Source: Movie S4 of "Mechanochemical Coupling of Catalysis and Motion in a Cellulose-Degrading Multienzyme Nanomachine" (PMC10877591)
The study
The authors use real-time atomic force microscopy (AFM) in liquid to watch single cellulosomes, large complexes of cellulose-degrading enzymes on a scaffold protein, from the bacterium Clostridium thermocellum on never-dried bacterial cellulose fibres.

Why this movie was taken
It shows representative native cellulosomes chosen from one behavioural class, to follow their position and shape. No cells are filmed. There are three panels (a, b, c); only a is filled in the first frame and only c in the last, so they seem to play in turn. Upper images are AFM height maps in false colour (brighter is higher; the bar is marked 14 nm). Green outlines appear to mark the tracked cellulosome; the meaning of red outlines is not stated. Lower plots give its tracked shape and centre-of-mass path on nm axes, with ID, time and distance; fill colour is r1/r2, a shape descriptor. The printed clock reads 0 s in the first frame and 56 s in the last; it may restart for each panel.

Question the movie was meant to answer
How do the position and shape of single cellulosomes, and the fibril beneath them, behave over time?

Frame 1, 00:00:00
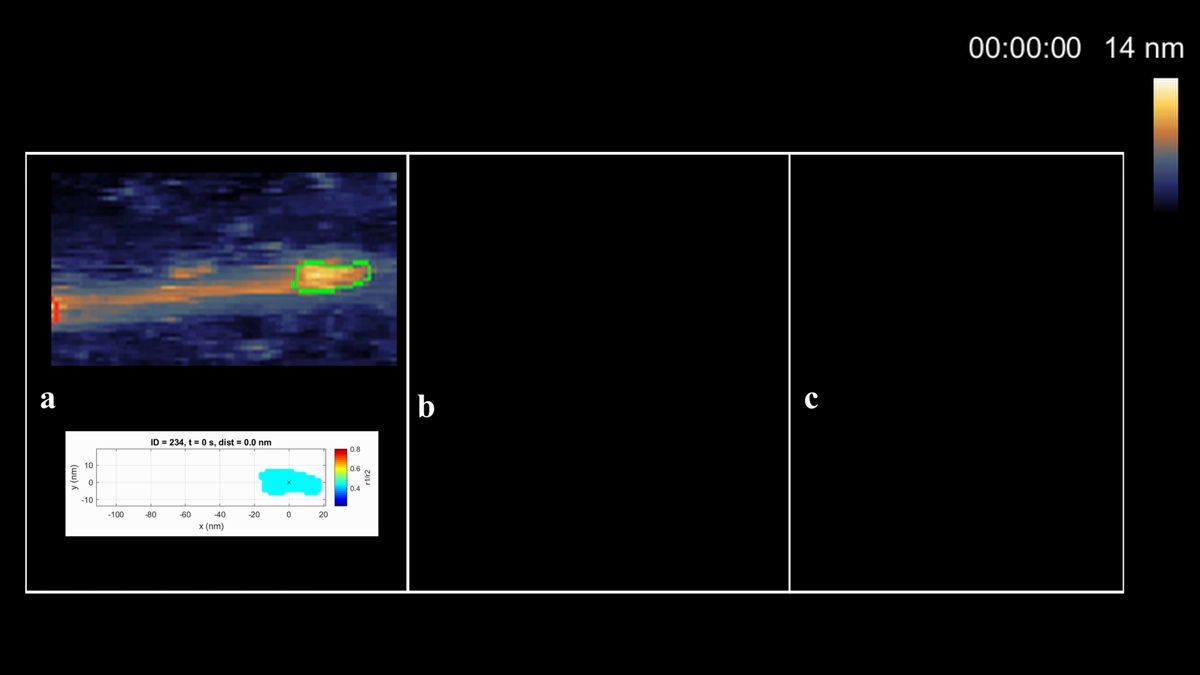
A single native cellulosome sits bound on a cellulose fibril at the start of its track. In *C. thermocellum*, this complex is built on the scaffoldin CipA, whose cohesin modules hold the dockerins of many enzymes. These include exoglucanases such as Cel48S, which work along a chain, and endoglucanases, which cut within it. A family 3 carbohydrate-binding module anchors the assembly to crystalline cellulose, while flexible linkers let the modules rearrange to fit the surface. Together the enzymes release mainly cellobiose.

AFM reads height, so the complex shows as a raised body on the lower ridge of the fibril. Its tracked footprint is about 35 by 14 nm, somewhat broadened by the tip, with its long axis along the fibril and r1/r2 a little above 0.4. This fits a complex spread along the chain direction, which would put several enzymes in contact with cellulose at once, though the image cannot resolve individual modules.

The fibril is continuous on one side of the complex and fainter and lower on the other; one frame cannot tell earlier degradation from natural variation. Displacement is still zero, so the experiment now asks whether the complex stays, slides or changes shape, and whether the fibril beneath loses height.

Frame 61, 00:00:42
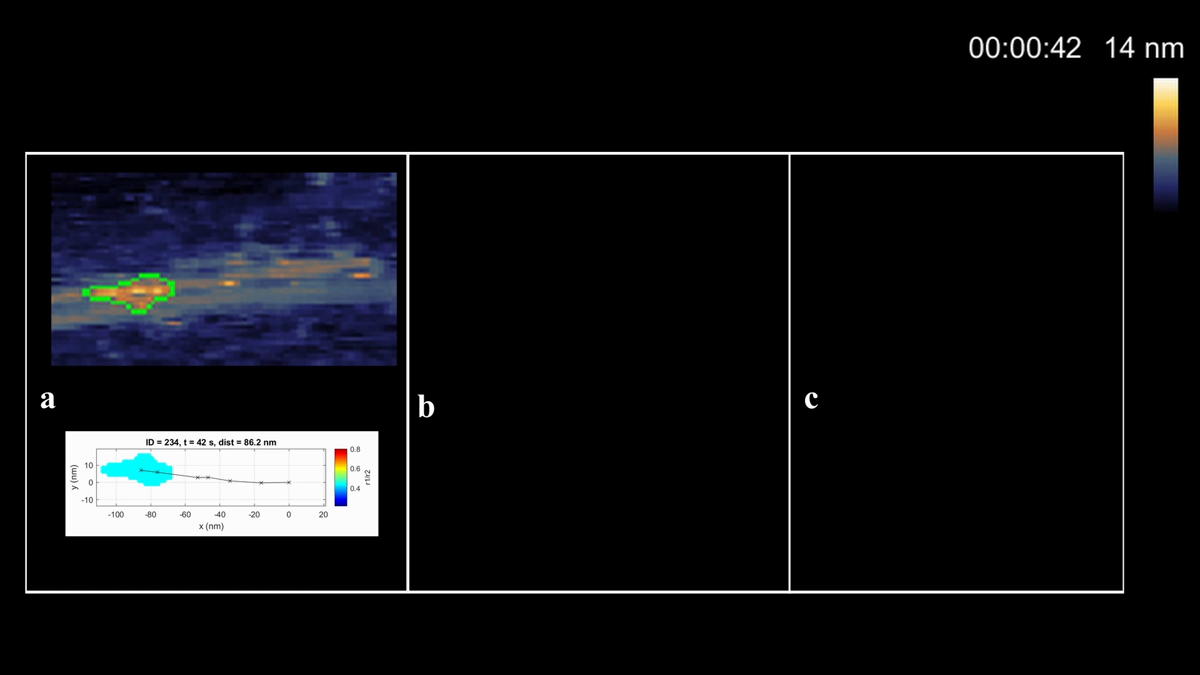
The cellulosome slides along the fibril while repeatedly changing shape. Its centre of mass moves 86 nm in 42 s without reversing at any sampled point, about 2 nm/s on average. Steps are uneven: progress slows to 6 nm between 21 and 28 s, when the front stalls and the rear closes up, then the complex stretches to r1/r2 near 0.3 and reaches forward, gaining 24 nm by 35 s. The rear follows afterwards. This inchworm-like alternation between compact and extended forms probably reflects flexible linkers letting some modules find new contacts while others hold on, though outline errors on the rough ridge could exaggerate it.

The complex travels toward the continuous side. The ridge it has crossed drops from about 7 to 5 nm and divides into two strands, while the ridge ahead largely keeps its height until the complex arrives. The total cross-section left behind falls by less than a tenth, within scan variation, so the strands have mainly come apart and removal of cellulose is not clear. This resembles fraying: in earlier AFM, native cellulosomes made local cuts that loosened fibrils (PMC8576811). A second, lower body is outlined separately on the vacated start site from 14 to 35 s, with the outline that a companion movie of this study labels "sitting", so another complex may also act there.

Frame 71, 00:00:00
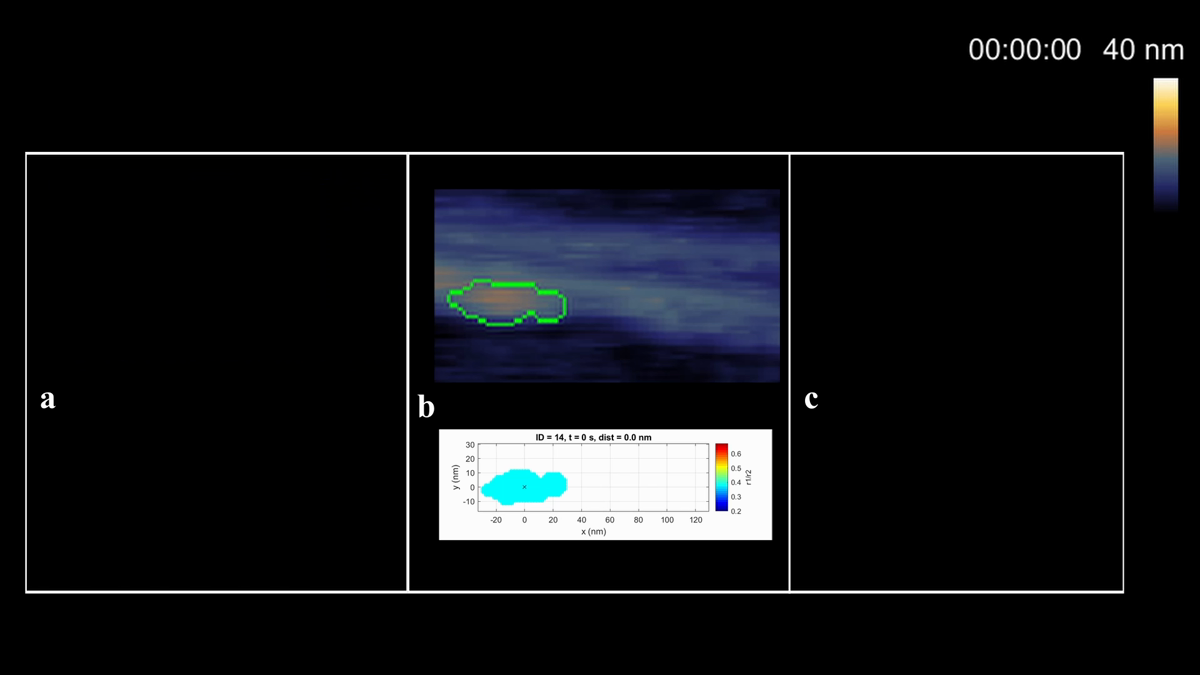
A second native cellulosome now begins its own track on a different, broader cellulose fibre, so the clock's return to zero is a new molecule and not a reversal of the first. The first track simply ends here, which says nothing about whether that complex stopped or detached.

This cellulosome's footprint is about 60 by 24 nm, larger than the first, but at a similar elongation (r1/r2 just under 0.4) and again with its long axis roughly along the fibre. Native complexes vary in enzyme content and compactness, so it may carry more subunits or be more spread out; tip broadening could also contribute. It has a tall main body and a lower lobe at one end, possibly modules extended on flexible linkers, though the lobe is near fibre height and could include cellulose. The height scale is now 40 nm, so brightness cannot be compared directly with the first fibril. Movement and fibre loss cannot be judged yet.

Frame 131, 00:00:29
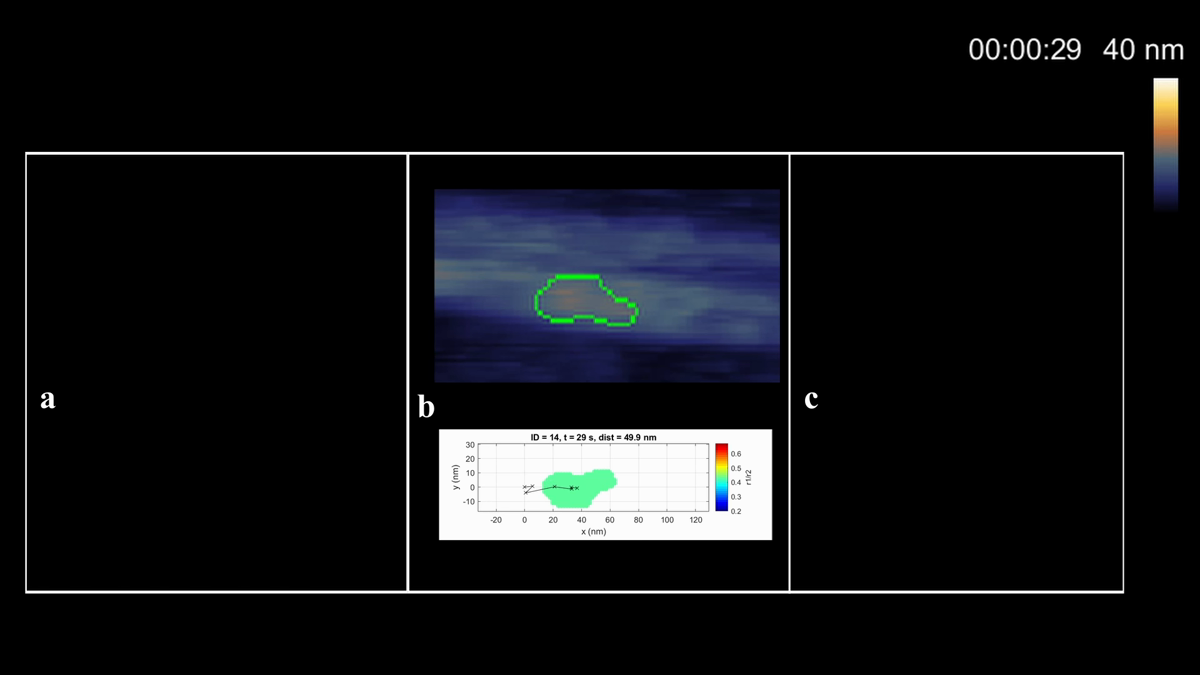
The second cellulosome also moves along its fibre, but in a burst between near-pauses. It stretches to r1/r2 near 0.3 at 4 s, with a narrow trailing lobe, then its centre slips back about 5 nm by 8 s. By 12 s the rear has closed up by over 20 nm while the front reaches ahead, and the centre jumps about 20 nm. Another 12 nm follows by 16 s as the complex compacts to nearly 0.5. It then almost stops, although the front reaches roughly 10 nm further by 29 s while the rear barely moves.

Rear modules probably stay bound while the front shifts, then release and let flexible linkers recoil. Part of the jump may therefore be shape change rather than catalytic travel. The plotted 49.9 nm is path length including the backslip; net advance is about 37 nm. The lobe's changing position argues against a fixed extension. The vacated fibre remains, with no height loss distinguishable from scan-to-scan variation, so any removal here is shallower than this scale resolves.

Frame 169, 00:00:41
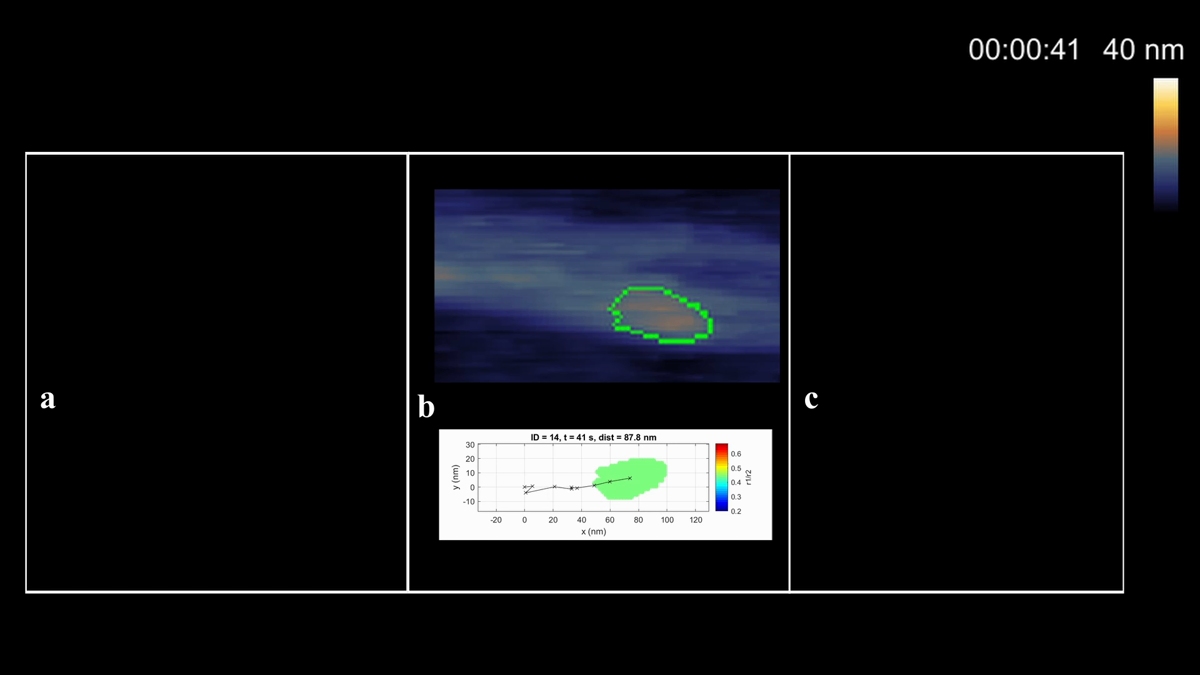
The second cellulosome completes an inchworm-like cycle: it reaches forward, shifts its mass, then draws in its rear. From 29 to 33 s its front extends about 25 nm as a narrow lobe while the rear barely moves, and r1/r2 falls below 0.3. By 37 s the front gains another 10 nm or so and the tallest material has moved into the forward part. By 41 s the front holds and the rear pulls up over 30 nm, restoring a compact form near 0.45.

Both ends end up 35-40 nm ahead at similar length, so this is true translocation, not only the shape change that might explain part of the earlier jump. Forward modules probably gain new contacts through flexible linkers before rear contacts release. The centre moves about 38 nm in 12 s, roughly 3 nm/s, but such reaches need not mean one cut per cellobiose passed. The vacated fibre edge may be slightly lower, though neighbouring stretches fluctuate similarly.

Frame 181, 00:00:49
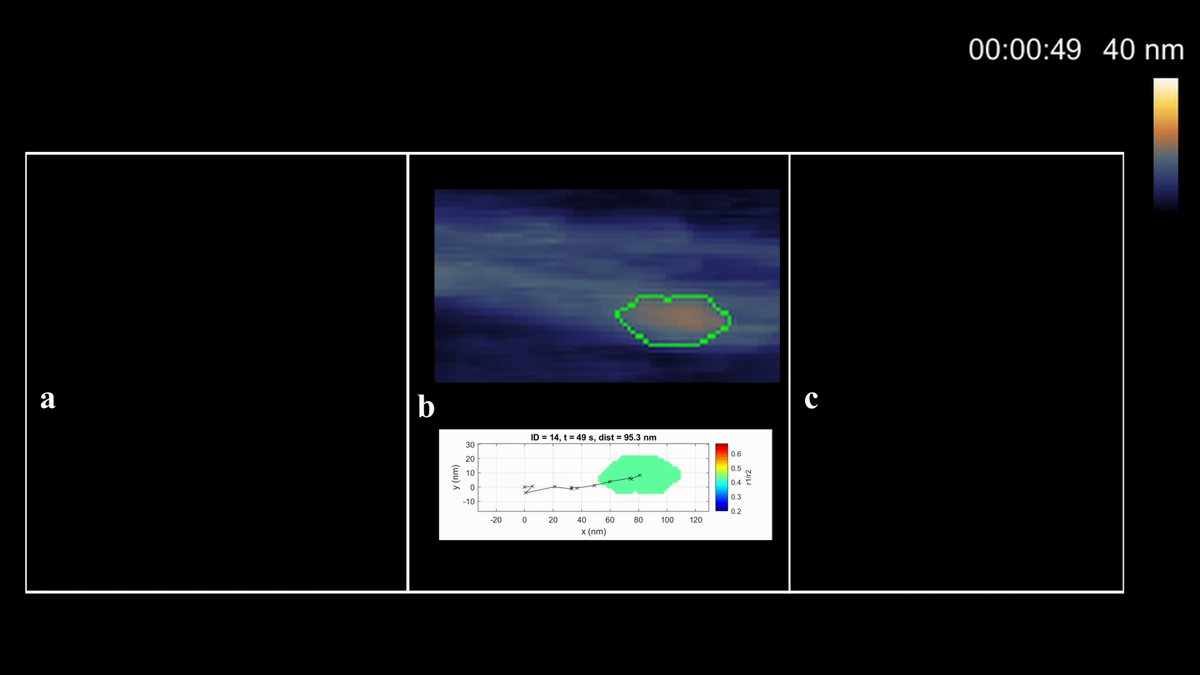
The second cellulosome slows after its rapid advance, then begins another small reach. Its centre shifts only about 1 nm by 45 s, effectively a pause at this resolution, then about 6 nm by 49 s, for an average near 1 nm/s against roughly 3 nm/s in the preceding burst. During that second step the front extends about 10 nm while the rear hardly moves, lengthening the complex to nearly 60 nm.

This repeats the front-first order seen before 41 s, but on a smaller scale: r1/r2 falls only slightly, to about 0.42, and no narrow lobe forms. Some modules probably remain attached at the rear while others sample cellulose ahead, so the advance so far may be mostly spreading. The pause could reflect enzymes cutting in place, waiting for accessible chains or simply tight binding; height images cannot distinguish these.

The fibre behind persists without resolvable loss. At 45 s fibre and background brightened together, indicating a height-baseline shift, not swelling.

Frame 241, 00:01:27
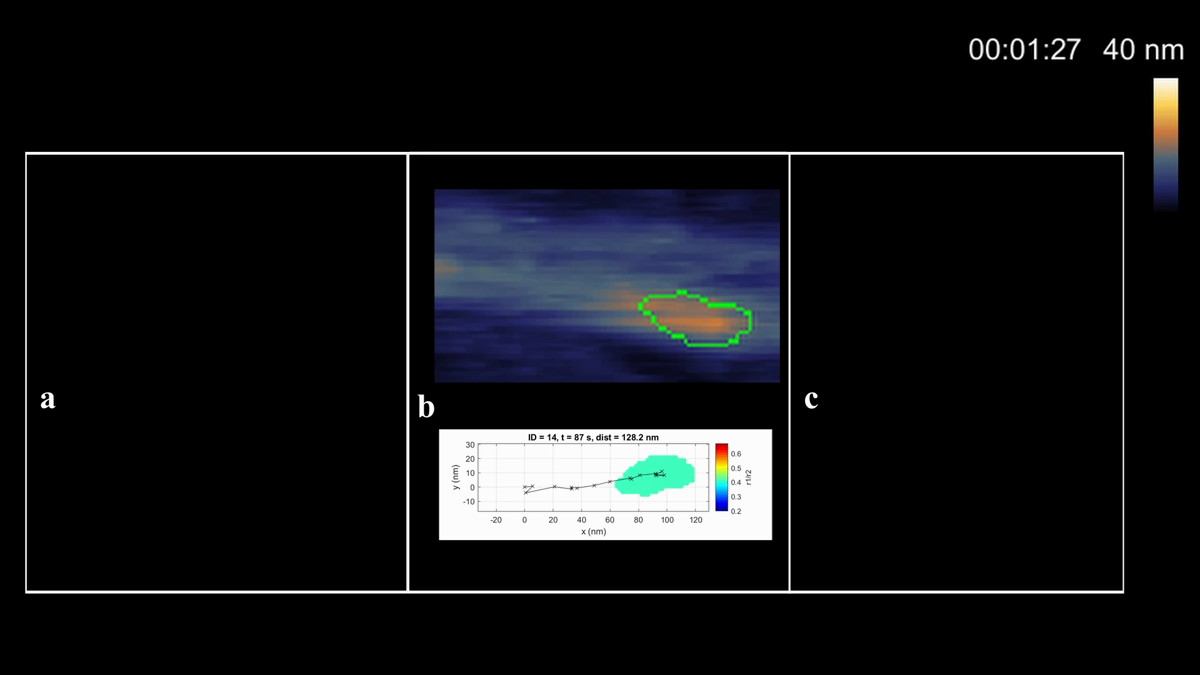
The second cellulosome completes its small reach, then stays almost in place while continuing to change shape. By 62 s its rear has drawn up about 15 nm and its front has gained nearly 10 nm, so the spreading seen at 49 s became real translocation. Its centre then wanders within a few nanometres, slipping back about 5 nm between 83 and 87 s. The path grows by 33 nm in 38 s, but net advance is only about 12 nm, nearly all of it before 62 s.

Rear and front shift back and forth by up to about 10 nm, and r1/r2 varies between about 0.37 and 0.45. Some modules probably hold the complex while others sample nearby cellulose, perhaps because accessible chains are scarce ahead, though outline jitter contributes. At 87 s tall material extends behind the outline, possibly a trailing part of the complex or another bound particle, making the last centre position less certain. The main ridge of the fibre behind persists. The fibre margin along the abandoned track lies about 3 nm further in than at 49 s, close to the image resolution, so loss there is possible but not yet established.

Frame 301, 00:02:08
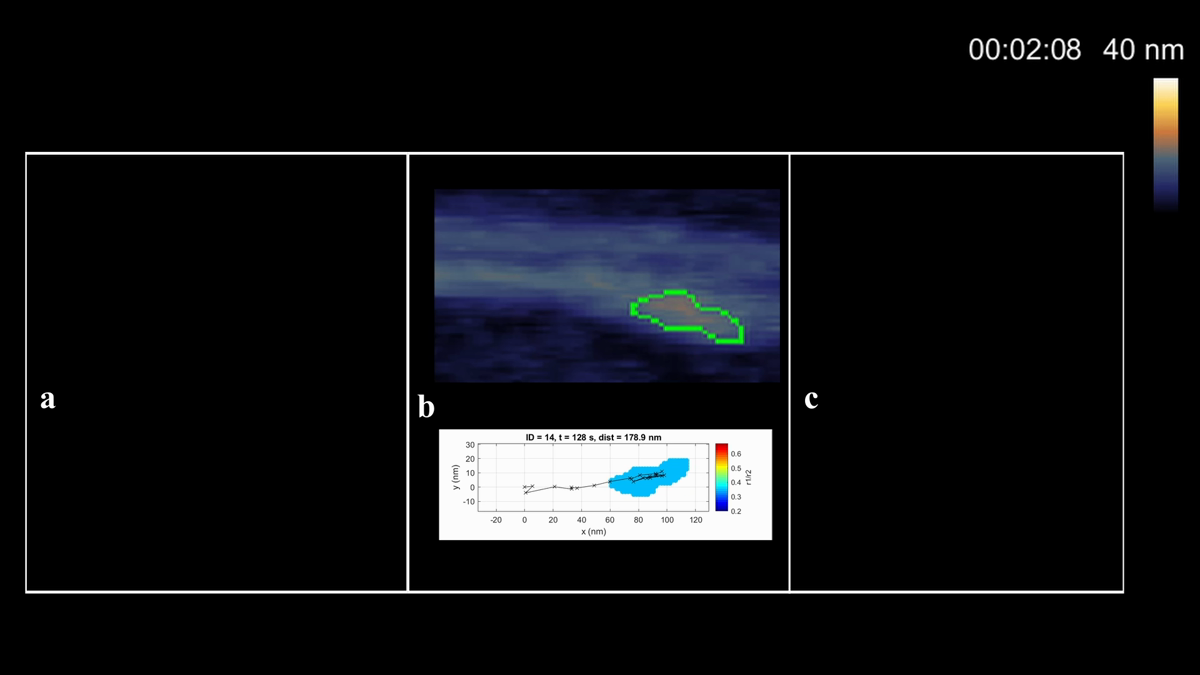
The second cellulosome now shuttles back and forth over one stretch of fibre without advancing. From 91 to 95 s its mass shifts back about 12 nm. By 99 s the front reaches 13 nm ahead while the rear holds, stretching the complex to about 75 nm (r1/r2 near 0.25). It is compact by 116 s (about 0.47), with the rear some 25 nm further forward, but 17 s pass unsampled and that one frame carries the outline a companion movie labels "sitting". By 124 s both ends have slipped back 7-11 nm, and it re-elongates by 128 s. The path grows by 51 nm, yet the centre ends slightly behind its start. Extension therefore no longer secures lasting progress. Forward modules probably lose their hold, or find few usable chains.

The tall trailing material at 87 s joins the outline by 91 s, so it was more likely part of the complex. The complex also looks lower, even when compact at 116 s; sinking into the surface, subunit loss or a height-baseline shift are possible.

The fibre margin behind it now clearly retreats. Along the track the complex crossed earlier, the edge steps inward by several nanometres between 99 and 128 s while the main ridge keeps its height. This fits removal or loosening of an edge strand by the cellulosome, but the tip or an unseen enzyme could also take a loosened strand away.

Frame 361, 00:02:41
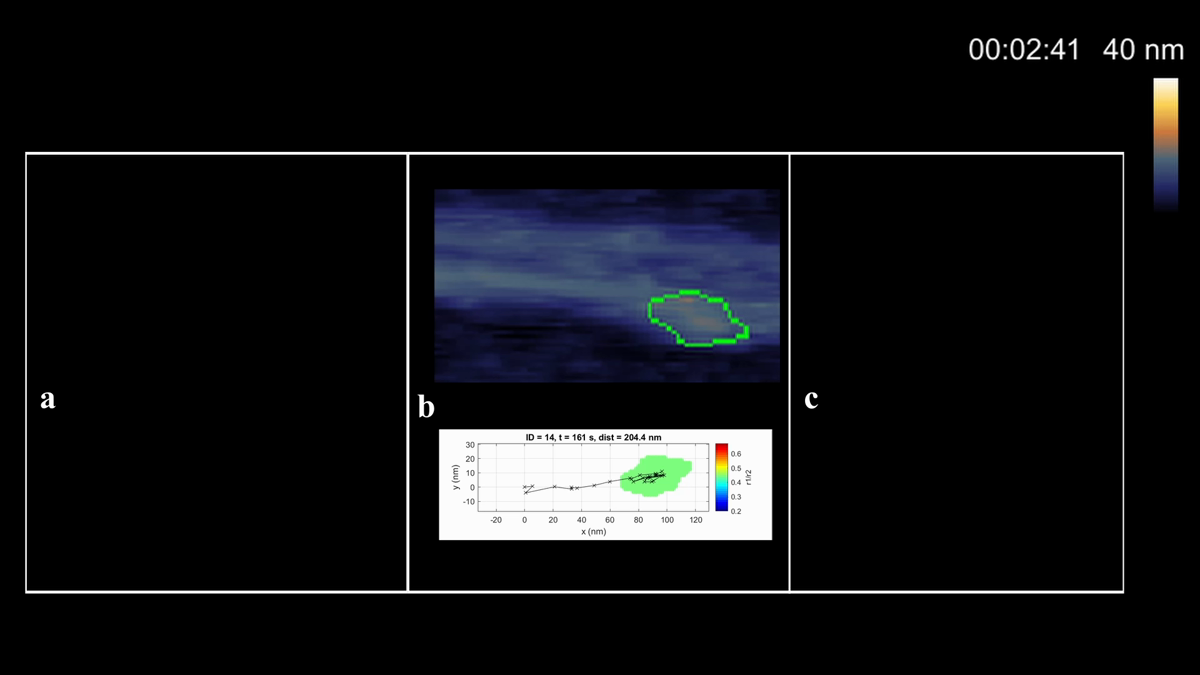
The second cellulosome now stays held at one site and rearranges there. Its path grows by 25 nm in 33 s, about half the total of the previous interval, and its centre ends only a few nanometres ahead.

From 128 to 137 s the front withdraws about 12 nm while the rear draws up about 7 nm, so the extended front contact is given up and not used to pull the body forward. The complex is roundest at 141 s (r1/r2 near 0.56), then spreads at both ends by 145 s. After a 12 s gap it is broader across the fibre and overhangs its edge. Linkers probably let modules search sideways and backward as well as ahead, while cellulose-bound modules keep the anchor.

The body looks taller during compaction at 132-141 s, which weakens permanent subunit loss as the reason for its earlier lowering, then lower again when spread. The fibre margin behind the complex stays cut back and moves in slightly further next to its rear, while the main ridge alongside is unchanged. Local cutting during the stall is therefore plausible, but scarce chains or non-productive binding could still be what holds the complex.

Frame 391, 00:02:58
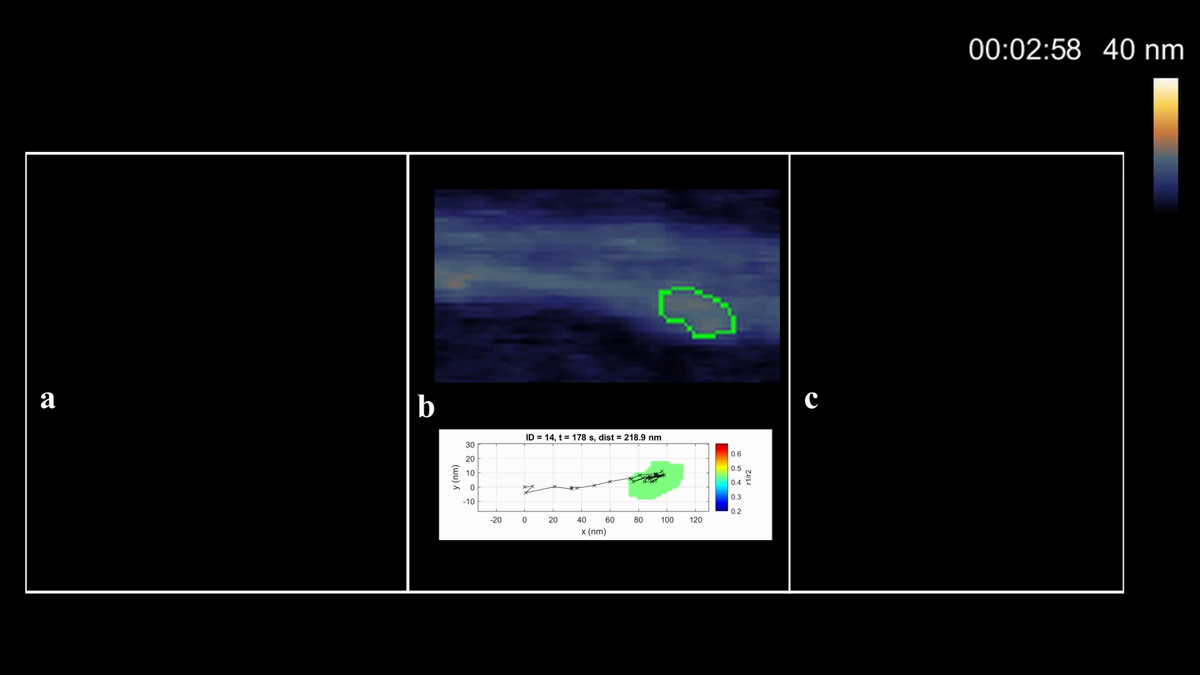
The second cellulosome remains held at the same site, with its forward part pulsing out and in while its rear stays nearly fixed. By 170 s the front has withdrawn about 10 nm and the complex becomes rounder (r1/r2 about 0.47). By 174 s the front has reached out again by about 12 nm, then it pulls back some 8 nm by 178 s. The rear creeps up only about 6 nm, so the path grows by 14.5 nm with almost no net advance.

The front-first reach persists but no longer leads to a large rear pull-up. Probably rear modules stay firmly bound while forward modules, on flexible linkers, repeatedly fail to gain a lasting hold; outline error could account for part of each pulse. The complex still lies obliquely over the fibre edge, perhaps limiting usable surface ahead.

Just behind it the fibre margin now lies about 8 nm further in than before the complex first arrived, although the main ridge is intact. The loss is thus local, on the side the complex followed, and fits an edge strand being cut or detached; catalysis itself is not reported. A tall spot near the start of the track at 178 s resembles one seen there at 87-99 s, so it may be a recurrent visitor or scan noise.

